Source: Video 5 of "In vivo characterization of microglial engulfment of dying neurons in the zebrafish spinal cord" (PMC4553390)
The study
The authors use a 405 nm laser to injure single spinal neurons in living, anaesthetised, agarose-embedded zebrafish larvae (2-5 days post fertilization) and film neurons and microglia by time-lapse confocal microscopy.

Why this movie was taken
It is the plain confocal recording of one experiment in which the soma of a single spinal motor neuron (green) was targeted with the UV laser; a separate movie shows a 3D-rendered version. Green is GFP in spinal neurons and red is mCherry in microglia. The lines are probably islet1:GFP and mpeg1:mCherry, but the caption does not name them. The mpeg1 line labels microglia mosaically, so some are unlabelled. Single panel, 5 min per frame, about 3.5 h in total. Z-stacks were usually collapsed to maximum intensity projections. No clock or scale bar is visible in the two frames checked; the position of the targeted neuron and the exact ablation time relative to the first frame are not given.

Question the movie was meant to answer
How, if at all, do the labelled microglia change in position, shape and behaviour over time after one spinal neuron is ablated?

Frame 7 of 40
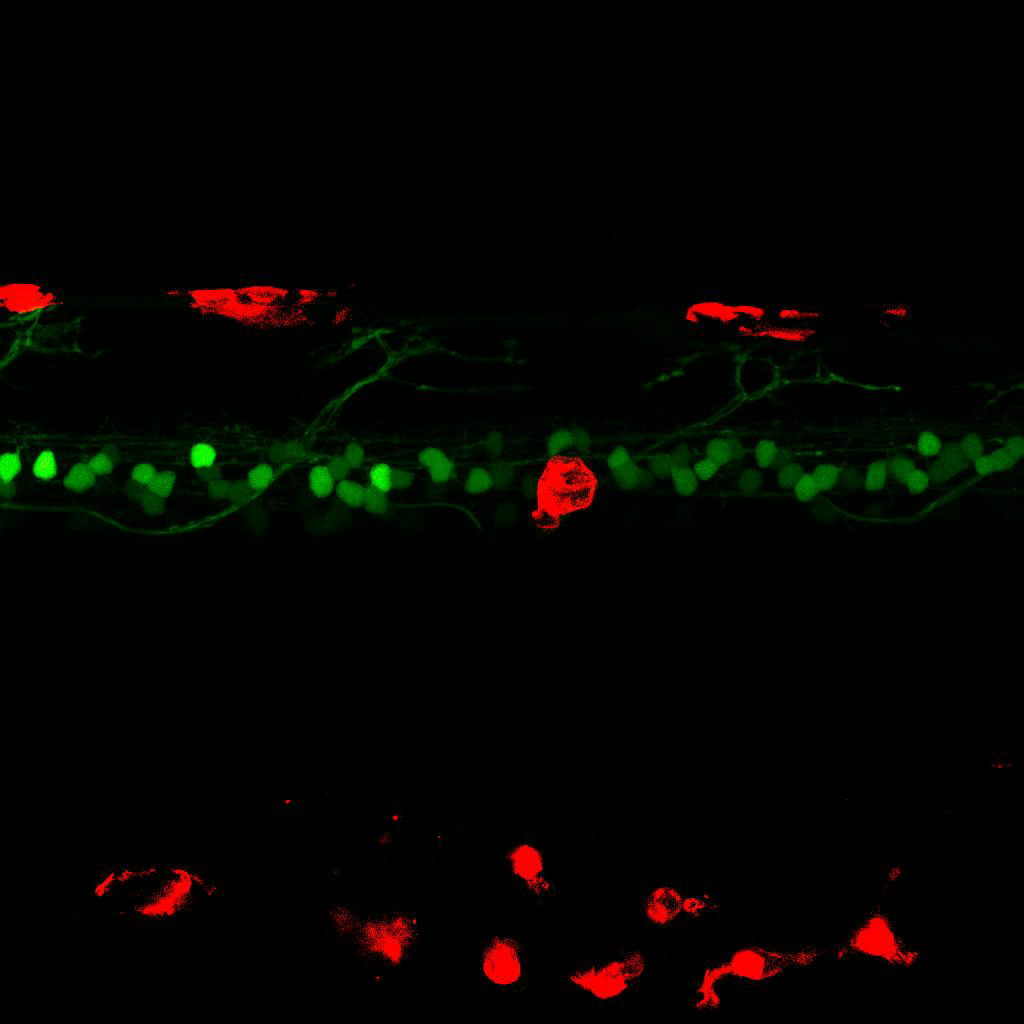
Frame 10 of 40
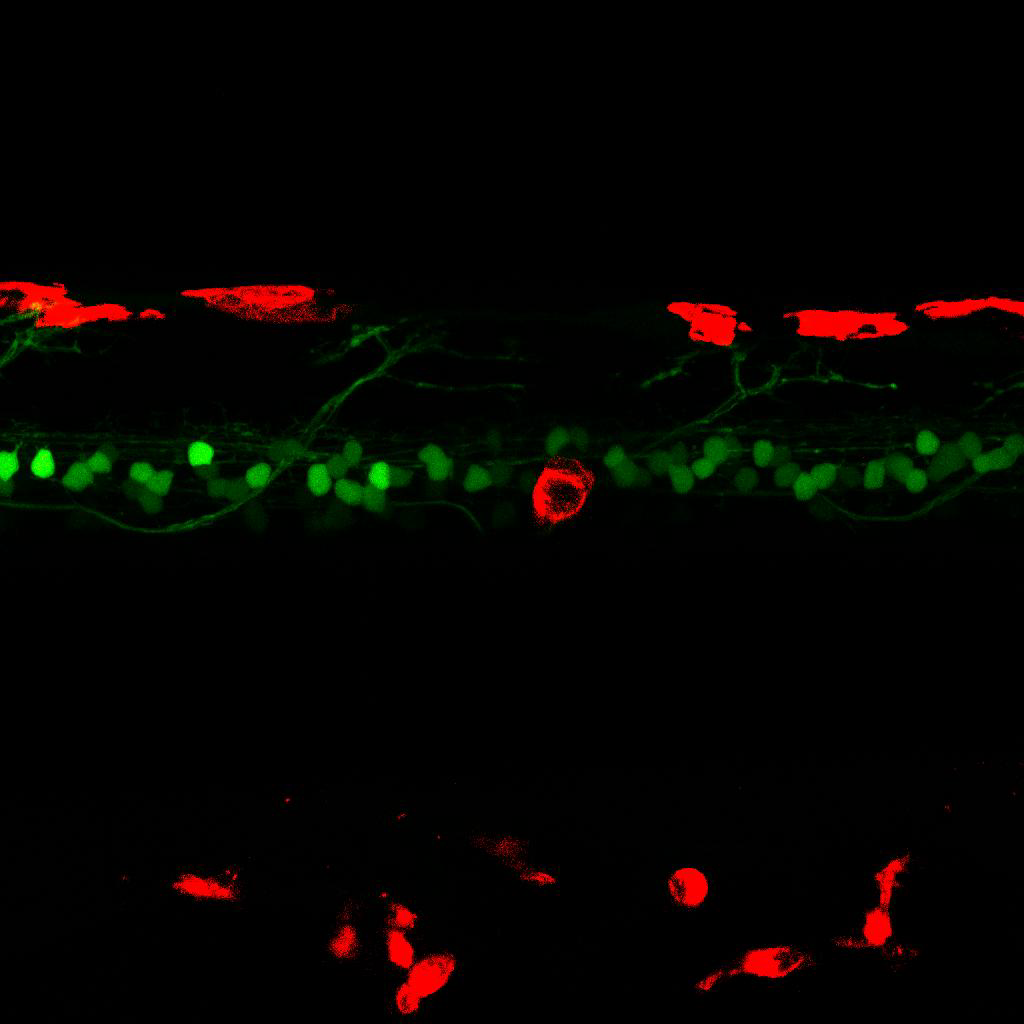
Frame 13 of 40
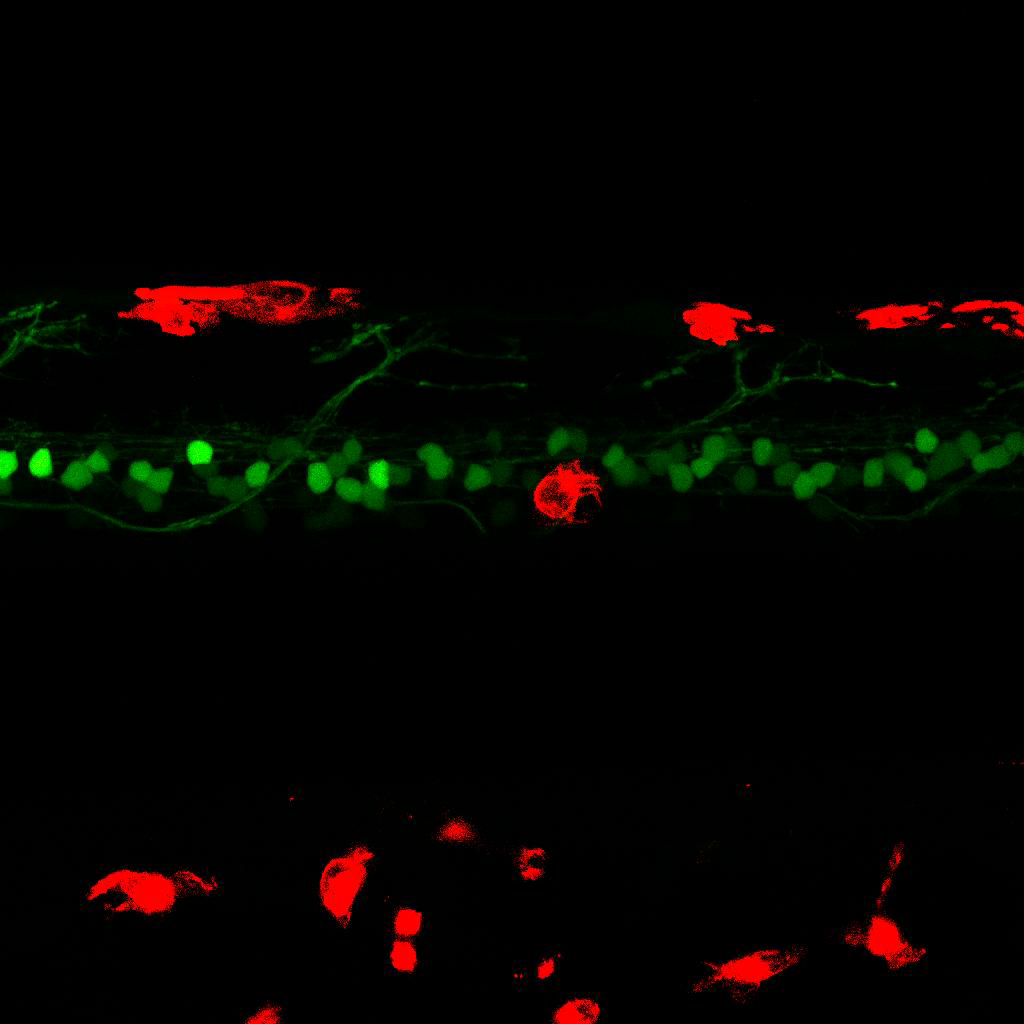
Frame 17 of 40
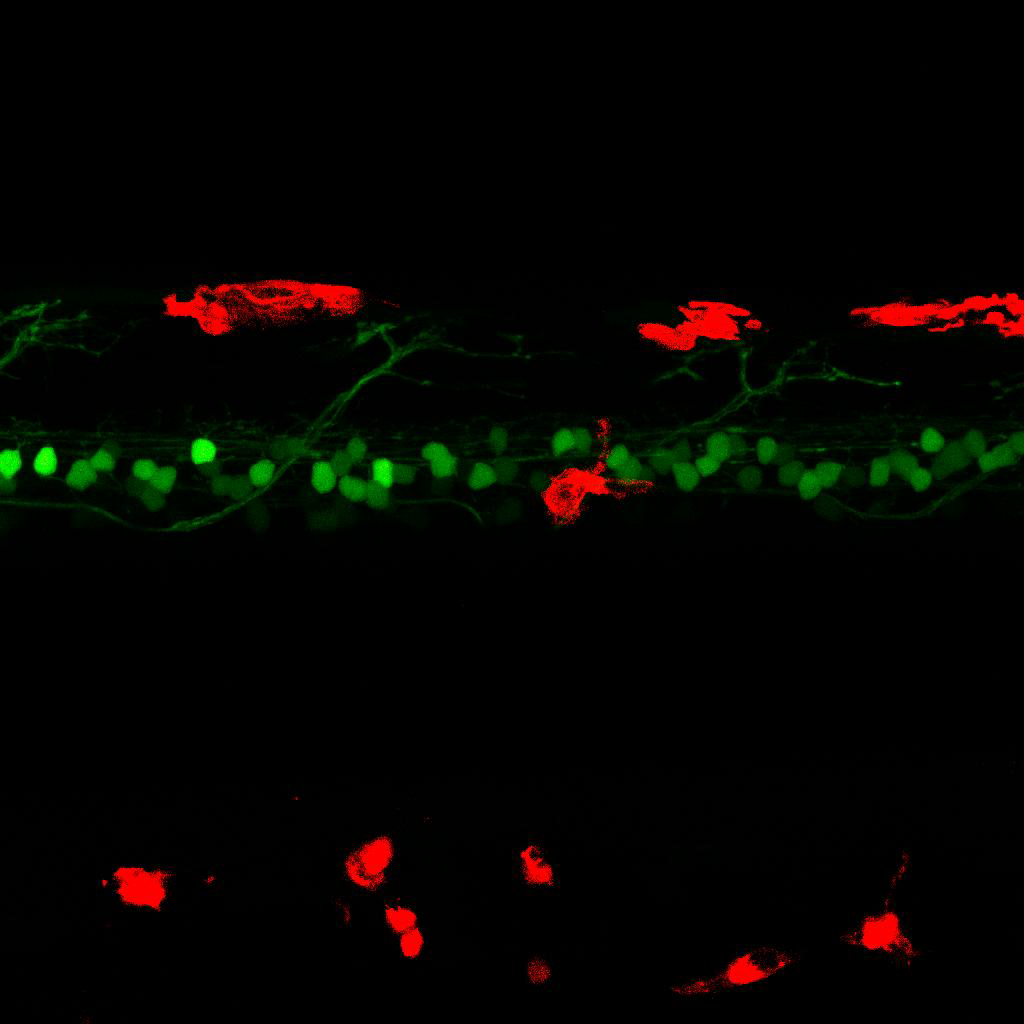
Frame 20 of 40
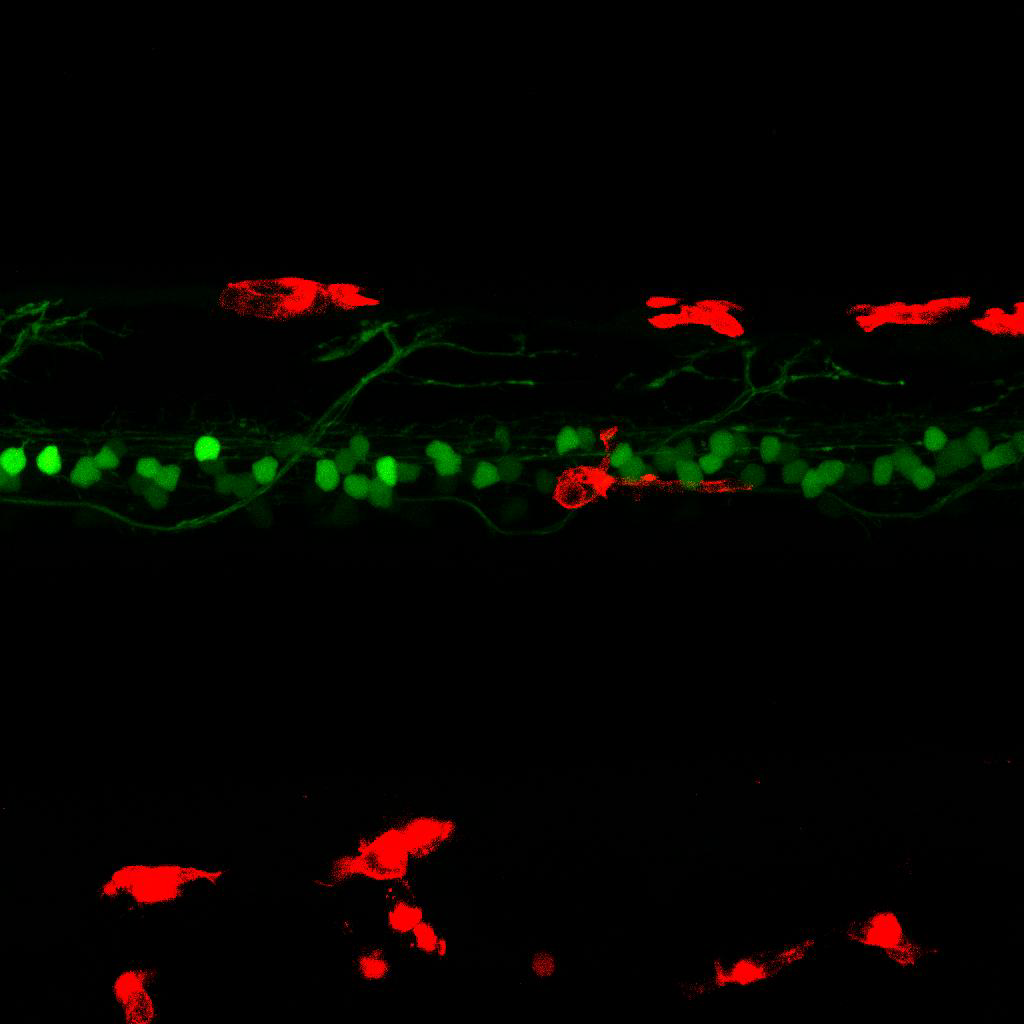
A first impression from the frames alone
MCherry cells far from the lesion also round up around dim compartments, so the microglia's hollow may not be specific to corpse uptake. Seen: several mCherry cells far from the candidate ablation site become rings or bowls with a dim centre, including a compact ring ventrally near frames 7-13 and 21 and a hollowed large cell near frame 28. The microglia shows a similar ring at frames 9-12. Inference: these cells act as an accidental within-movie control. Their hollows could be phagosomes from other meals, fluid vacuoles, or nuclei if this mCherry is excluded from the nucleus; the form of mCherry is not stated. The microglia's hollow looks large and is well timed with arrival, so uptake is still plausible, but a ring alone is weak evidence for a phagosome.

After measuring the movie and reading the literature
Distant immune cells also show smaller hollow compartments
In one fish, labelled immune cells far from a laser-killed spinal neuron also contain dark pockets, so a ring shape alone does not prove that a cell has swallowed the corpse, although the responding microglia's pocket was larger than nearly all of theirs and formed beside the killed neuron's position.

What cannot be settled comes first: this projection has no nuclear, membrane or lysosomal marker, and only one frame precedes ablation. So no hollow, near or far, can be identified, and no baseline for the distant cells exists.

The question was whether the hollow ring of the microglia answering a single-neuron ablation is special, given that other red cells also look hollow.

The distant hollows are there. Ventral cells show rims around dim centres at frames 7, 14, 21, 26, 28 and 29, and a dorsal cell carries a dim crescent at frames 23-28. Synthetic solid cells give no detections in 200, hollow ones 200 in 200. The reader's single ventral ring over frames 7-13 is in fact several cells. Some of the effect is probably sampling, since ventral cells are cut at a flat stack face in the authors' 3D movie.

Size partly separates near from far. The microglia exceeds 7 µm at exactly frames 9-12 at all four detection thresholds. Distant cells do so never at three thresholds, and in 2 of 148 candidates at the loosest. By half-maximum width, 4 of 18 compact microglial hollows reach 8 µm against 0 of 30 distant ones. Among weakly saturated cells the result holds: 4 of 33 against 0 of 78 cell-frames. These are repeated views of a few cells and one responder, not independent cases.

Place and timing fit uptake. The 8.0 µm soma vanishes between frames 1 and 2; the microglia arrives at frame 5; its 8-9 µm hollow lies 4-7 µm from the lost soma.

Several measurements do not help that reading. Persistence fails as a discriminator: the microglia's main hollow lasts frames 7-13, but a dorsal one lasts frames 13-19, and 19 of 23 microglial links are single-frame. No green cargo is visible in any ring, though GFP is lost at ablation. Falling saturation makes the microglia's hollow easier to see after frame 8. The large ring was not found in Videos 3 or 4; in Video 4 the compact phase is saturated.

The source paper reports this microglia's 10 µm phagosome-like structure from a rendering (Fig. 7) and AnnexinV cargo in another fish (Fig. 5), but in what I read says nothing of the distant cells. The nearest other work measures phagosomes from microglial mCherry and checks Rab5 and Lamp1. Vacuoles in control microglia are also described.

The caution that a ring alone is weak evidence stands. It is ordinary knowledge, and it does not overturn the uptake reading.

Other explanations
1. Distant hollows mainly nuclei (0.25). For: 3-6 µm, eccentric, often single. Against: Methods give plain UAS:mCherry with no stated nuclear exclusion; most come and go between 5-min frames, though focus or z-position changes could do that too. Test needed: nuclear label; cannot be run.
2. Distant hollows mainly projection gaps, folds or z-truncation (0.25). For: ventral cells cut at a flat stack face; 43 of 66 distant links single-frame; dorsal cells are thin and overlap. Against: smooth rims with deep centres at f7, f21, f28, f29. Test needed: single sections; not available.
3. The microglia's ring is not corpse uptake but nucleus, fluid vacuole or curled lamella (0.2). For: no cargo seen, less saturation when it appears, one cell, and the rendered cup tip appears close to the upper stack face (by eye; the automated check in a check failed), so its open mouth might be a clipped surface. Against: size match to the soma, place and timing.
4. Distant macrophages reacted to the laser (0.05). Not testable with one pre-ablation frame.
(1 and 2 concern the distant cells, 3 the microglia, so the figures do not sum to one.)

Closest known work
Nearest: PMC9674339 (passages opened): zebrafish microglia expressing UAS:nfsB-mCherry; phagosome number and size measured from the mCherry channel alone, 1-18 or 1-21 per cell, with Rab5/Lamp1 channels viewed afterwards. Same negative-contrast logic; differs in tissue, in having 3D stacks and markers, and in lacking a distant-cell comparison with an ablation responder.
PMC4553390 (opened): same movie; reports the microglia's phagosome only.
PMC13125305 (passages opened): control microglia have vacuoles (membrane-enclosed, >2 µm) not all acidified; brain, 10 dpf.
PMC9524573 (passages opened): mpeg1:mCherry macrophages engulf blood stem cells in unwounded caudal haematopoietic tissue; whether this field lies over that tissue is not established.
PMC11171791 (passages opened): giant macrophage vacuoles in PIKfyve mutants are fused lysosomes.
PMC4073275 (passages opened): large-vacuole phagocytes after brain ablation, not in healthy brain.
Left as new: only the within-movie size comparison, from one fish.

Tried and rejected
First detector run had a masking error and was discarded. First dorsal crop missed the cells; redone, where some zoom tiles (e.g. f21, f35) were off-target. My first draft used persistence as a discriminator and gave 15 hand-picked distant hollows and a 12-25 px offset; recounting gives 14 hollows and 15-24 px, and persistence is withdrawn because the microglia's links are as often single-frame. My earlier 'dorsal maximum 6.0 µm' held only for compact shapes; with any shape it is 6.9 µm (7.1 at the loosest depth). Automated stack-edge test from Video 6 was confounded and gave no answer. No GFP cargo seen in any ring. Neighbouring neurons also dim over f1-12 (230 to 15 at (575,457); 196 to 94 at (715,457)); fading, drift or damage not resolved.

